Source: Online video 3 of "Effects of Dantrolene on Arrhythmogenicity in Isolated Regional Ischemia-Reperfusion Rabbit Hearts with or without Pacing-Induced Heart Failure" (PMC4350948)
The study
The authors tie off a coronary branch in rabbits for 30 min, reperfuse for 15 min, then optically map the isolated, Langendorff-perfused hearts before and during 10 µM dantrolene, with or without prior heart failure, to test its effects on ventricular arrhythmia.

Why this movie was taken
It shows one non-failing heart during dantrolene infusion, under rapid pacing from the right ventricular apex with the pacing interval shortened in steps (the related figure covers 120 and 110 ms). Single panel: left ventricular epicardium, about 25 × 25 mm. The signal is most likely membrane voltage (RH237); calcium (Rhod-2) was also recorded. Red is depolarization, blue repolarization, as fractional fluorescence change per pixel. Cytochalasin D suppresses motion. Recorded at 269 frames/s (about 3.7 ms each); the file contains repeated frames and no clock, so playback timing is unsure. The reperfused zone is not marked.

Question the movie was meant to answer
How do activation waves travel across the mapped surface during rapid pacing with dantrolene, and does their pattern change over time?

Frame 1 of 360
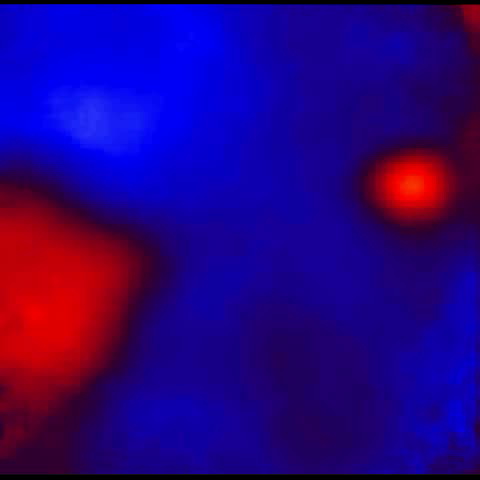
The left ventricular epicardium is a sheet of myocytes electrically joined by gap junctions. Sodium current fires each cell and current passed to its neighbours carries the wave, while calcium and then potassium currents set how long each cell stays depolarized and refractory. Each depolarization also triggers calcium release through RyR2, the sarcoplasmic reticulum channel that dantrolene stabilizes, and that calcium feeds back on membrane voltage. Shortening the pacing interval leaves less time for excitability and calcium release to recover. After ischemia-reperfusion, recovery is probably uneven, so the test is whether waves still cross in an orderly way or alternate, block or re-enter.

At this moment most of the mapped surface is repolarized, but two separate areas are depolarized: a broad territory reaching one edge of the field, and a small, round, sharply bounded island near the opposite edge. The broad area could be a wave entering from outside the field or the tail of one still repolarizing; a single frame cannot give direction. The island might be a breakthrough from deeper muscle or the Purkinje network, or a patch that repolarizes late. The strongly repolarized tissue beside the broad area suggests neighbouring regions are out of phase, though per-pixel scaling makes the strength of signal a poor guide to absolute voltage.

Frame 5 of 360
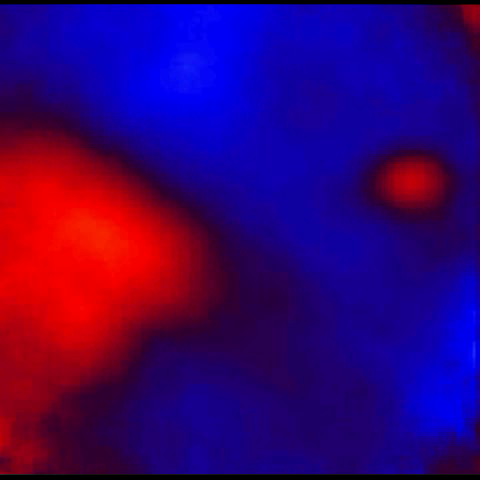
The broad territory is an activation wave invading recovered myocardium. Its edge pushes several millimetres into the field and also along the field's margin, while signal behind it strengthens, as expected when newly fired cells pass current through gap junctions to excitable neighbours. If each distinct image is one camera frame, the leading edge moves at roughly 0.5 m/s, plausible for rabbit ventricle, though the repeated frames make this loose.

The wave does not advance equally on all sides. Its central tip and one flank move freely, but the opposite flank barely shifts, leaving a notch. Cells there may still be partly refractory or weakly coupled after reperfusion; fibre orientation could also slow crossing, so this is not yet block.

The island fades and shrinks slightly without recruiting its surroundings. That argues against the breakthrough suggested earlier and favours a patch repolarizing late, although per-pixel scaling of a poor signal could exaggerate it.

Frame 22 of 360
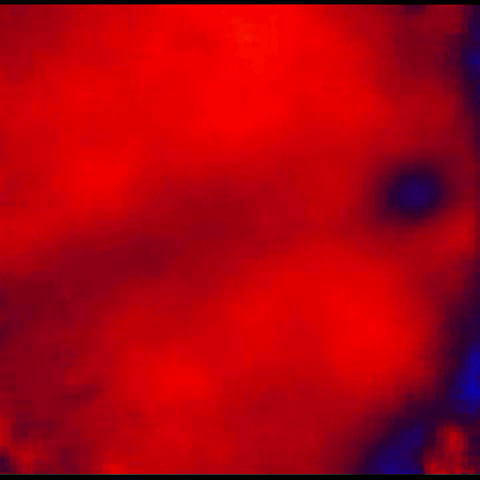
The wave completes its crossing, so nearly all the mapped myocardium is depolarized together. The front keeps moving away from its entry side without turning back. Its central tip slows while the flanks catch up, and the cells in the earlier notch fire soon afterwards. They were therefore activated late, not blocked, and the wave shows no re-entry. The far margin is reached last: one far corner is just firing, while the other gives only a weak, patchy response. A band of weaker signal now runs inward from the entry side, probably where the earliest-activated cells are starting to repolarize as potassium current takes over.

The island behaves differently. It stays depolarized as the front reaches and merges with it, then appears repolarized while its neighbours are depolarized. Refractory cells with very late timing could do this, but a patch only 3 to 4 mm wide should be pulled along by its coupled neighbours. Unless coupling there is poor, an inverted optical signal is at least as likely, which weakens my late-repolarization reading.

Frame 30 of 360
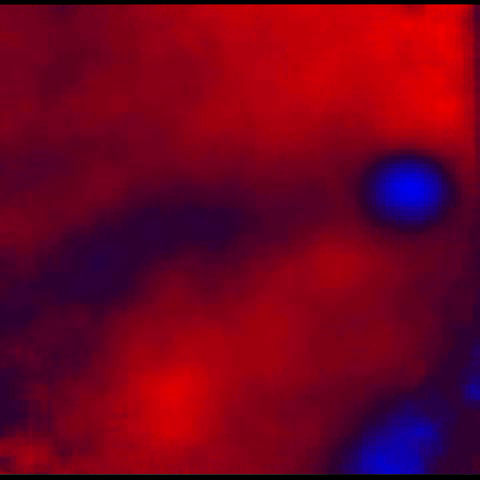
The myocardium is now repolarizing, broadly in the order it fired. Cells on the entry side lose their depolarized signal first, while those in one far corner, among the last to activate, reach their peak and remain strongest. The decline is gradual, as expected when potassium current slowly outweighs calcium current.

Recovery is uneven, though. The weak band deepens and lengthens toward the island, while a patch beside it stays depolarized. Those cells probably fired later or have longer action potentials; dispersion like this can favour block of the next beat, but none is visible here.

The other far corner, which never clearly depolarized, becomes more strongly repolarized. It could be out of phase or poorly recorded. The island also deepens and widens, even as neighbours on two sides begin to recover. Simple signal inversion should start reversing with them, so that explanation is now less secure, though not excluded.

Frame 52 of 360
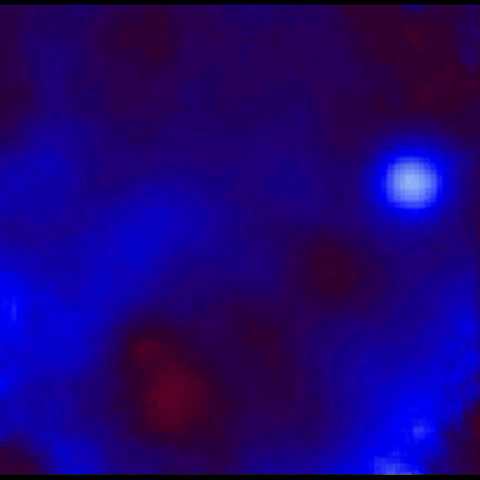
The left ventricular myocytes finish repolarizing, and no new wave enters. Potassium current now outweighs calcium current almost everywhere, so sodium channels should be recovering for the next paced beat. Recovery widens from the entry side and the central band, but also from the repolarized far corner, so activation order explains less of the sequence than I suggested.

The depolarized patch beside the band retreats from its edges and splits, leaving one clear remnant and fainter spots. It recruits no neighbours; repolarized cells around it probably draw current from it and hasten its recovery. The main remnant outlasts even the late-firing far corner, which favours locally longer action potentials over late activation alone, subject to per-pixel scaling. Such cells could be refractory if the next beat comes early.

The island becomes even more negative as its surroundings repolarize, the opposite of what simple inversion predicts. Its brief red centre is probably colour-scale overflow, so a scaling artefact remains plausible.

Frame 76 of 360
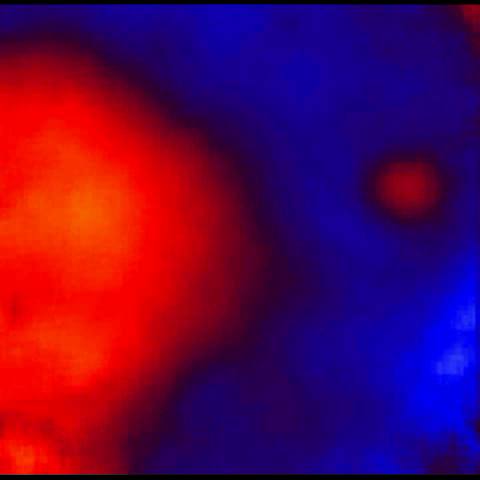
The next beat has arrived: another activation wave enters from the same side, about 120 ms after the first, and spreads into myocardium that has regained excitability. The last depolarized remnants fade before the front reaches them, and enough sodium channels have evidently recovered on the entry side for a strong response. A small depolarized focus at the edge grows into a broad, convex front with no fragmentation or re-entry, and its tip again leads before slowing as the flanks widen. The repeated entry site and the interval fit capture of a 120 ms pacing step, and support reading each distinct image as one camera frame.

The flank beside the former late-repolarizing remnant lags. Residual refractoriness could slow it, but fibre orientation or weak coupling would also do so; the lag is not yet block.

The island swings from strongly negative to depolarized well before the front reaches it, and recruits no neighbours. A spot of the same size lies at the same place in the authors' other movie of a non-failing heart, where it also changes sign out of step with the muscle around it. It is therefore more likely a fixed, poorly recorded spot than tissue firing on its own.

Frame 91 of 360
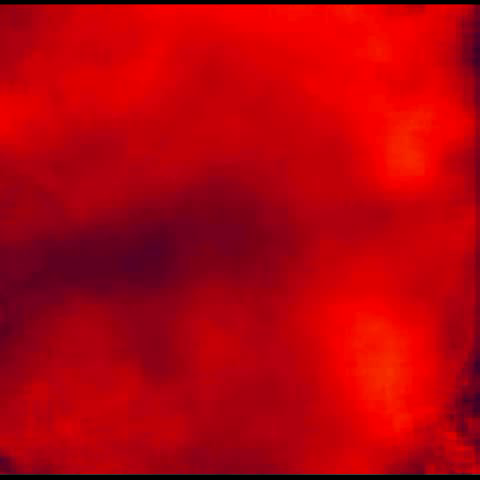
The second wave completes its crossing and depolarizes nearly all the mapped myocardium, without re-entry or sustained block. The lagging flank fires late, so those cells had enough recovered sodium channels after all. Both far corners now depolarize too, apart from ragged margins, with one staying strongly repolarized until just before activation.

Repolarization begins in the same central band as on the first beat, while the far side is only reaching its peak. Muscle on either side of the band fired at nearly the same time yet stays more depolarized, so the band probably has shorter action potentials as well as early activation. Its return suggests a stable regional difference, which might or might not reflect reperfusion injury.

The front reaches out a narrow bridge to the island and absorbs it. Unlike the first beat, the island does not turn clearly negative amid depolarized neighbours, which weakens a fixed inversion. Beat-to-beat alternation is possible, but two beats cannot establish it and scaling could contribute.

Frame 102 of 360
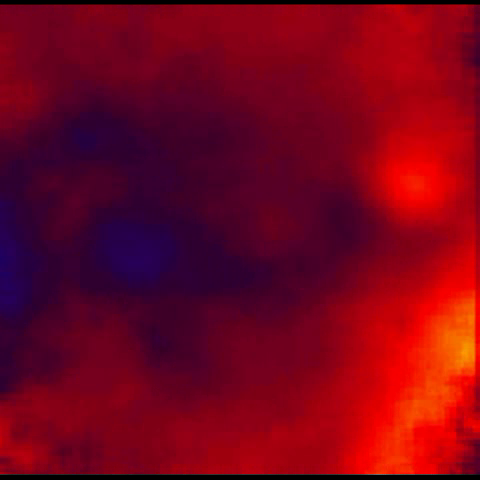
The myocardium is repolarizing after the second beat, while the last activation reaches one far corner. The peak of depolarization there shifts outward and strengthens at the margin as muscle behind it recovers, so the wave is probably leaving the field. This takes roughly 19 ms if each distinct image is one camera frame.

Recovery deepens first in the central band, then spreads to the entry edge and surrounding muscle. The band half-recovers about 40 to 45 ms after firing, against 55 to 60 ms at the entry edge, which fired earlier. That supports shorter action potentials in the band, perhaps from faster potassium-driven repolarization or earlier decline of calcium current.

A round patch at about the island's position peaks, then fades more slowly than its neighbours, one of which is already much more repolarized. At this stage of the first beat it was strongly negative, so its sign is not a reliable guide to local recovery. Neither the patch nor the corner re-excites recovering muscle, so there is dispersion of repolarization but no re-entry.

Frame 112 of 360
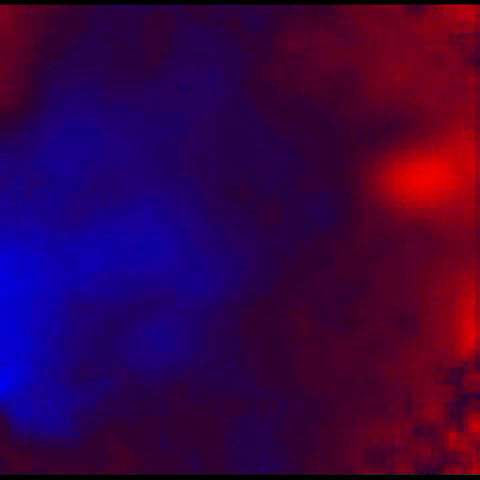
The myocytes are repolarizing across most of the mapped surface, probably because outward potassium current increasingly outweighs calcium current. Recovery spreads from the entry side and central band toward the far side, broadly following activation order. The late-firing corner keeps its peak at first, then loses most of its signal, so the second wave ends there without turning back. One corner on the entry side still recovers late, so the sequence is not purely activation order.

The long and short responses have changed places since the first beat. The lagging flank stayed depolarized for about 80 ms then, but now clears with its surroundings after about 55 ms. The far corner beyond it barely responded then, but fired strongly this time and is still partly depolarized. Neighbouring regions changing in opposite directions is how spatially discordant alternans would look, though two beats cannot establish it.

The island peaks briefly, then stays depolarized while its neighbours recover, and it excites none of them. Its sign differs from the first beat, but an unreliable optical signal could explain that.

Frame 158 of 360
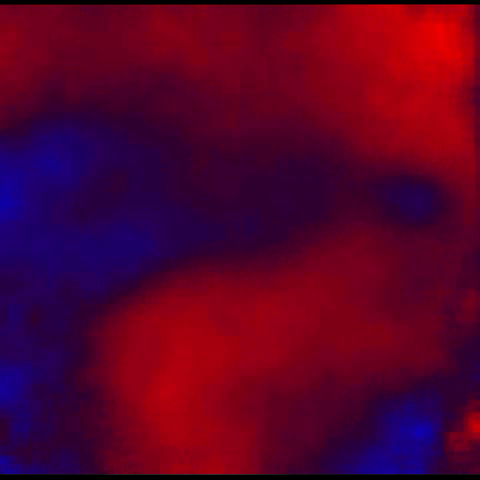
A third wave enters from the same side only about 100 ms after the second, and it no longer crosses as one front. It starts as two prongs, weaker than the earlier waves, then runs along the leading flank and through the centre while stopping at a sharp border with the lagging flank. Muscle just across that border fires about 40 ms later, nearly all at once, and only after the far side has been excited. This is the first local block: the pocket was probably still refractory when the front came from the pacing side, then was reached by a detour or from deeper muscle. It is now depolarized beside repolarized muscle, an arrangement that can support re-entry, but nothing re-excites here.

The corner beyond the lagging flank again barely responds, as on the first beat and unlike the second. With the pocket's late, strong response, this supports discordant alternation between neighbouring regions, perhaps driven by alternating calcium release, which a voltage-like map cannot show.

The island holds its depolarized signal until this front arrives, then turns negative. As a doubtful optical spot, it adds little to that case.

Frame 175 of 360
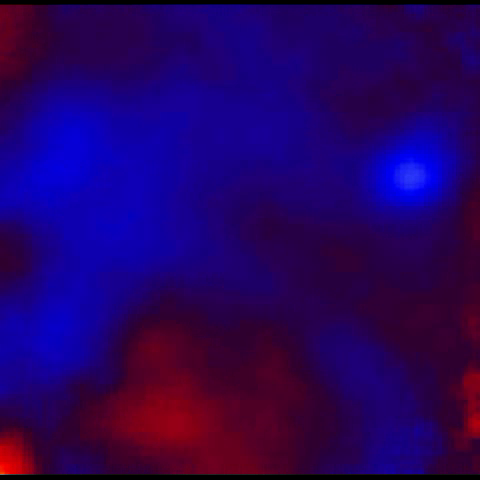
The myocytes finish repolarizing from the third beat, and recovery closes in on the late pocket instead of the pocket re-exciting its neighbours. The far corner beside the leading flank loses its depolarized signal quickly, whereas the pocket shrinks slowly from its edges and is still depolarized about 50 ms after it fired. Those cells fired late and may have longer action potentials; surrounding recovered muscle probably draws current from them. A similar remnant lingered after the first beat but not the second, so this flank is probably alternating between long and short responses.

The island becomes steadily more negative as its surroundings repolarize, again matching the first beat and not the second. Its extreme value may reflect scaling, so it is weaker evidence for a two-beat rhythm than the flank.

An entry-side corner depolarizes late and strengthens without spreading inward, suggesting delayed local activation or an edge artefact. A faint new focus on the entry edge may be the fourth beat beginning; if so, it arrives before the pocket has recovered.

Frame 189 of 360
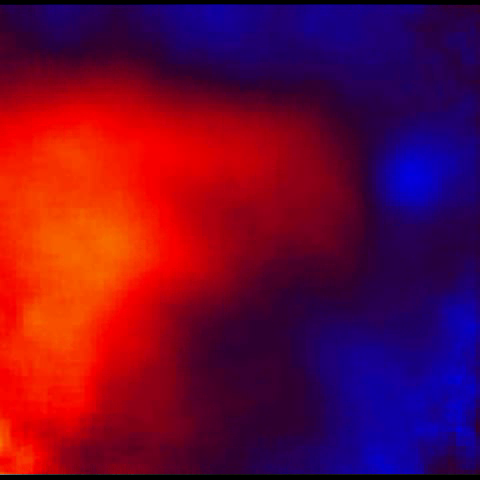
The fourth paced beat has begun, about 100 ms after the third: the entry-edge focus becomes a convex wave that crosses most of the field, confirming that it arrived before the late pocket had recovered. The wave spreads along the entry edge and across the centre toward the leading flank, where enough sodium channels have evidently recovered. It holds back around the pocket. That remnant shrinks and fades but never fully clears before the front merges with it, and it now gives only a weak signal, with the muscle beyond still repolarized. Persistent refractoriness from the third beat's late response probably limits sodium current there; this could be slow conduction or local block. No wave turns back.

The island becomes extremely negative, then partly reverses before the front touches it. A change that precedes the front by several millimetres cannot come from this wave's arrival, which again fits a poorly recorded spot better than coupled muscle.

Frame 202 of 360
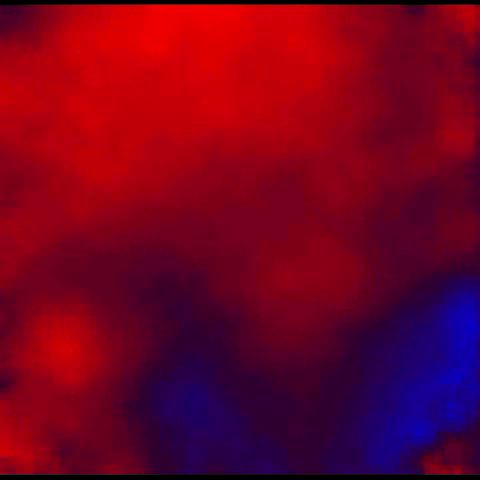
The fourth wave now appears to block locally: it captures the leading flank and centre but fails in the former late pocket. The front stalls at the pocket's entry-side border and then retreats as cells there repolarize, while the pocket itself becomes more negative instead of firing. Its late third response probably left sodium channels too little time to recover, although a very small, undetected response is possible.

Beyond the block, the front bends around the pocket's far side as a weak lobe, but the outer corner stays mostly repolarized. Such a detour could set up re-entry if the pocket recovers in time; no return wave is visible yet. A round entry-side patch also outlasts its recovering neighbours.

The pocket's failure follows a long, late response, and its short second response followed a long first one, so a growing long-short alternation fits this flank; so would progressive failure as pacing continues. The island loses its negative signal last among its neighbours, yet never becomes clearly depolarized.

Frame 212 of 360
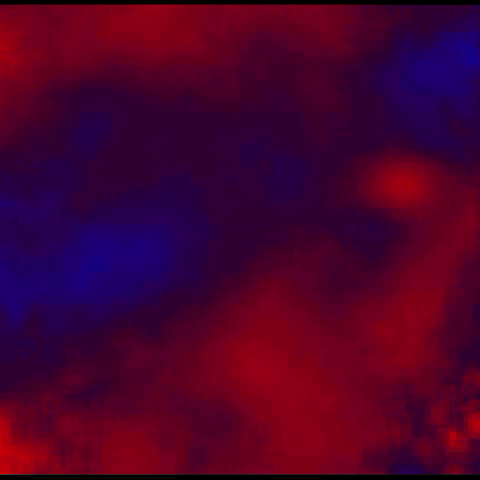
The fourth wave takes a detour and reaches the muscle that had seemed blocked. The weak lobe strengthens on the pocket's far side and spreads into the lagging flank; depolarization then appears in the pocket and, more patchily, the outer corner. The pocket responds about 40 ms after muscle just across the block border, the same delay as on the third beat, but its rise is only about a third as steep. It was blocked from the pacing side and apparently excited later from beyond the block, as partly recovered sodium channels would allow. Passive current from neighbours, or a wave in deeper muscle, could explain some of this weak, nearly simultaneous signal.

Meanwhile the entry side, centre and far corner of the leading flank repolarize, leaving late-depolarized cells beside recovering ones. That substrate favours re-entry, but no front returns into the recovered centre yet.

The island depolarizes late and outlasts its neighbours, as on the second beat, though its onset differs.

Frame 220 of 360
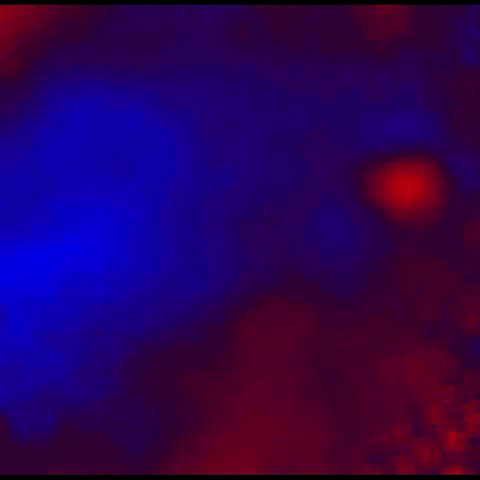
The late detour is dying out instead of re-entering. As the entry side and centre repolarize strongly, probably through outward potassium current, the pocket and lagging flank lose their depolarized signal in place. Their boundary with recovered muscle draws back toward the outer margin and sends no front inward. Their response stays weak and lasts only about 30 ms, far less than the long remnant after the third beat, as expected if cells excited before full recovery fire small, brief action potentials, though mostly passive depolarization would look similar. Long-then-short responses would fit alternation in this flank.

One entry-side corner loses its depolarization while the other keeps a patch. The leading flank's far corner becomes less negative, but no front connects to it, so this is too weak to call re-excitation.

The island strengthens early, then holds while its neighbours recover, exciting none of them. This resembles the second beat, but the flank's own responses are the better evidence for a two-beat pattern.

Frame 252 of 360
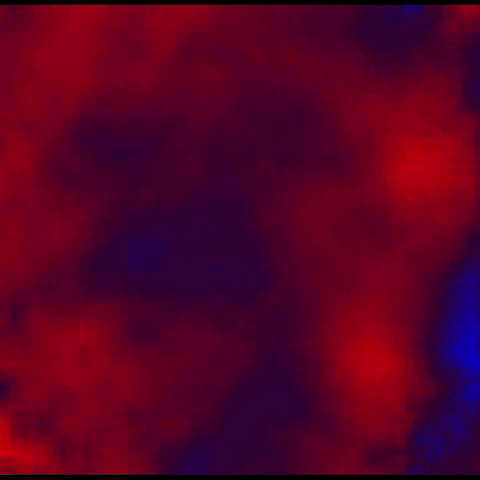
The fifth wave splits around the lagging flank. Its front spreads across the centre and leading flank but stops short of the former pocket, then sends one arm along the entry edge and another, later, down the far side. Muscle between the arms becomes less negative but does not clearly fire, while the outer corner's margin stays repolarized. Those cells were activated late on the fourth beat by the detour, so residual refractoriness probably limits sodium current. The centre is already repolarizing between the arms, favouring re-entry, but no front turns back.

This beat first surfaces as an elongated strip about 7 mm inside the entry edge, only about 80 ms after the same muscle last fired. The entry edge itself fires at its usual spacing of about 100 ms, so an early source and the paced wave probably merge. A wave rising from deeper muscle could supply the early strip, perhaps a remnant of the fourth beat's detour; an ectopic beat or optical filtering is also possible.

The island weakens, then strengthens as a narrow bridge from the front reaches it, and is still depolarized with its neighbours.

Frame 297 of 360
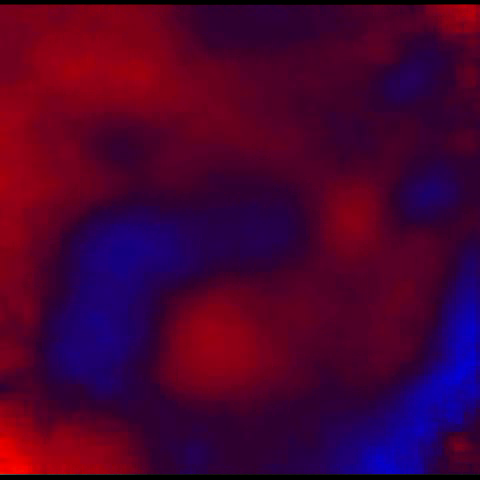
The fifth wave now turns back as re-entry. Its two arms meet in the lagging flank and return together through the recovered centre toward the leading flank, then split again along the entry side and the far side. Two counter-rotating turns sharing a central path make this a figure-of-eight pattern, with pivots about 10 mm apart. Cells that the wave had bypassed probably regained enough sodium channels to fire once it came round from behind, as unidirectional block with slow conduction allows.

The centre fires only about 70 ms after its last activation and the entry side last, reversing the paced order. By the end the arms have gone most of the way round and a new focus appears in the lagging flank near where the first return began, so a second turn is starting. A separate front enters from the leading flank's far corner before the return arm gets there and joins it, so a source outside the field, or a breakthrough from deeper muscle, also contributes.

The outer corner's margin stays repolarized. The island turns strongly negative and remains so while neighbours are depolarized, so neither clearly joins the wave.

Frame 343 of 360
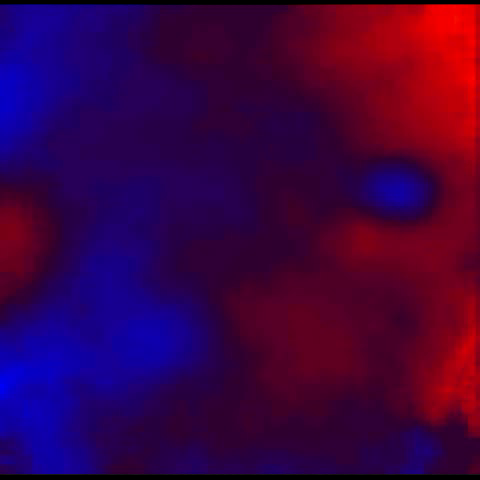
The re-entrant wave completes a circuit and begins another. The entry-side arm and the focus in the lagging flank join as an arc hooked around a small repolarized core. The arc weakens as it shifts into the centre, then the wave broadens into the recovered leading flank and far side, following the same central path as before. Around the pivot near the entry side, excitation passes every point of a full circle in about 70 ms, and the counter-rotating partner persists nearer the far side. The outer corner's margin depolarizes at last, probably because a long rest restored its sodium channels.

The entry side and pocket repolarize behind this wave. A new focus then appears at the usual entry point. That is where the rotating arm is heading, but it also falls close to when the earlier pacing rhythm would be due, so re-entry and pacing cannot be separated here.

The island becomes extremely depolarized before the wave joins it, then negative while neighbours remain depolarized. The colour scale overflows at its centre, so a scaling artefact is likely.

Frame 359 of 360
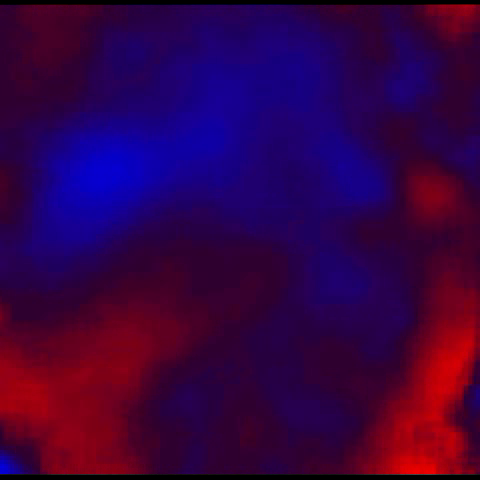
The rotating wave comes round again, but it is breaking up. The focus at the usual entry point fades within a frame or two instead of growing into a convex front, and the centre repolarizes further without firing at first. Excitation instead spreads along the entry edge and arcs toward the centre across the border of the lagging flank, as on the previous turn, with a weaker patch on the leading flank. The lagging flank had repolarized first, so its sodium channels probably had longest to recover, while the centre was probably still refractory. If pacing is still on, its capture is at best partial.

The arc hooks around a small repolarized core for about 70 ms per turn and briefly meets the previous wave's remnant, then the core fills. The outer corner stays depolarized as the leading flank's far corner fades, so recovery is widely dispersed and no single front organizes the field.

The island deepens, then abruptly depolarizes, as an unreliable spot would. Over the movie, orderly crossings give way to block, detours and figure-of-eight re-entry despite dantrolene, but without a pre-drug recording here, its effect cannot be judged.

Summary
Ventricular myocytes fire when sodium current brings them to threshold and excite their neighbours through gap junctions. They stay refractory until potassium currents repolarize them and sodium channels recover, so faster pacing exposes uneven recovery.

The file has no clock, but its 177 distinct images span about 0.65 s at the camera rate. In frames 1–30 and 64–102, two waves about 120 ms apart enter from the same side and cross nearly all the mapped epicardium at about 0.5 m/s. The lagging flank and the far corner beyond it change in opposite directions between them, one shortening and the other lengthening. The third wave comes only about 100 ms later, blocks at a sharp border, and the pocket beyond fires about 40 ms late (142–158). The pocket is still depolarized when the fourth wave arrives (175–189); that wave blocks there too, detours around it and dies out (202–220). The fifth splits around the same flank (244–256), and its two arms meet and return through the centre (263–284). Figure-of-eight re-entry follows, turning about every 70 ms, until excitation scatters at the end (359).

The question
The movie answers the pattern part of the question. Broad convex waves give way to discordant recovery, local block, a detour, a split front and then re-entry. The change begins when the interval between waves shortens from about 120 to about 100 ms. The authors' own list of videos titles this one induction of ventricular fibrillation (VF); what is mapped here is its organized start, not yet many independent wavelets.

The likely mechanism is that a shorter interval makes neighbouring regions alternate out of step, so late cells are still refractory at the next beat. In failing rabbit hearts after ischemia-reperfusion and cooling, discordant alternans steepened repolarization gradients, a front went round the blocked border, and VF followed [PMC8473906]. In other rapidly paced rabbit hearts, unidirectional block also preceded re-entry and VF [PMC6516663].

Two successive turns can be followed around one pivot, so re-entry at the surface is well supported. An early strip on the fifth beat and a front from the field's far corner show that deeper or outside sources may contribute. With no stimulus marker, the end of pacing cannot be timed. With no pre-drug recording or marked reperfused zone, the movie shows that VF can be induced during dantrolene, but not whether the drug delayed or promoted it.

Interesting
1. The same flank lags, alternates, blocks and becomes the return path (frames 76, 158, 202, 252–297). It may be a fixed weak region with slow recovery or poor coupling. I am confident of the location, less of the cause. Restitution mapping, then connexin-43 staining and registration to the reperfused zone, would test this.

2. The pocket fires from beyond the block on both the third and fourth beats, each about 40 ms late, before the fifth beat succeeds in turning back. A detour that fails may warn of one that succeeds. Confidence is moderate, because the pocket fires almost all at once, so a wave from deeper muscle or passive current could mimic a surface detour. Microelectrodes in the pocket and repeated pacing runs would test it.

3. The 3–4 mm island changes sign out of step with its neighbours. A spot of the same size sits at the same place in the authors' other movie of a non-failing heart, probably the same heart, where it also overflows the colour scale and is out of step, but no such spot is evident in the failing-heart movies. It is probably a poorly recorded spot on the heart surface, such as a vessel or scar, rather than muscle with its own rhythm, and it should not count as evidence of alternans. Raw fluorescence traces would settle this.

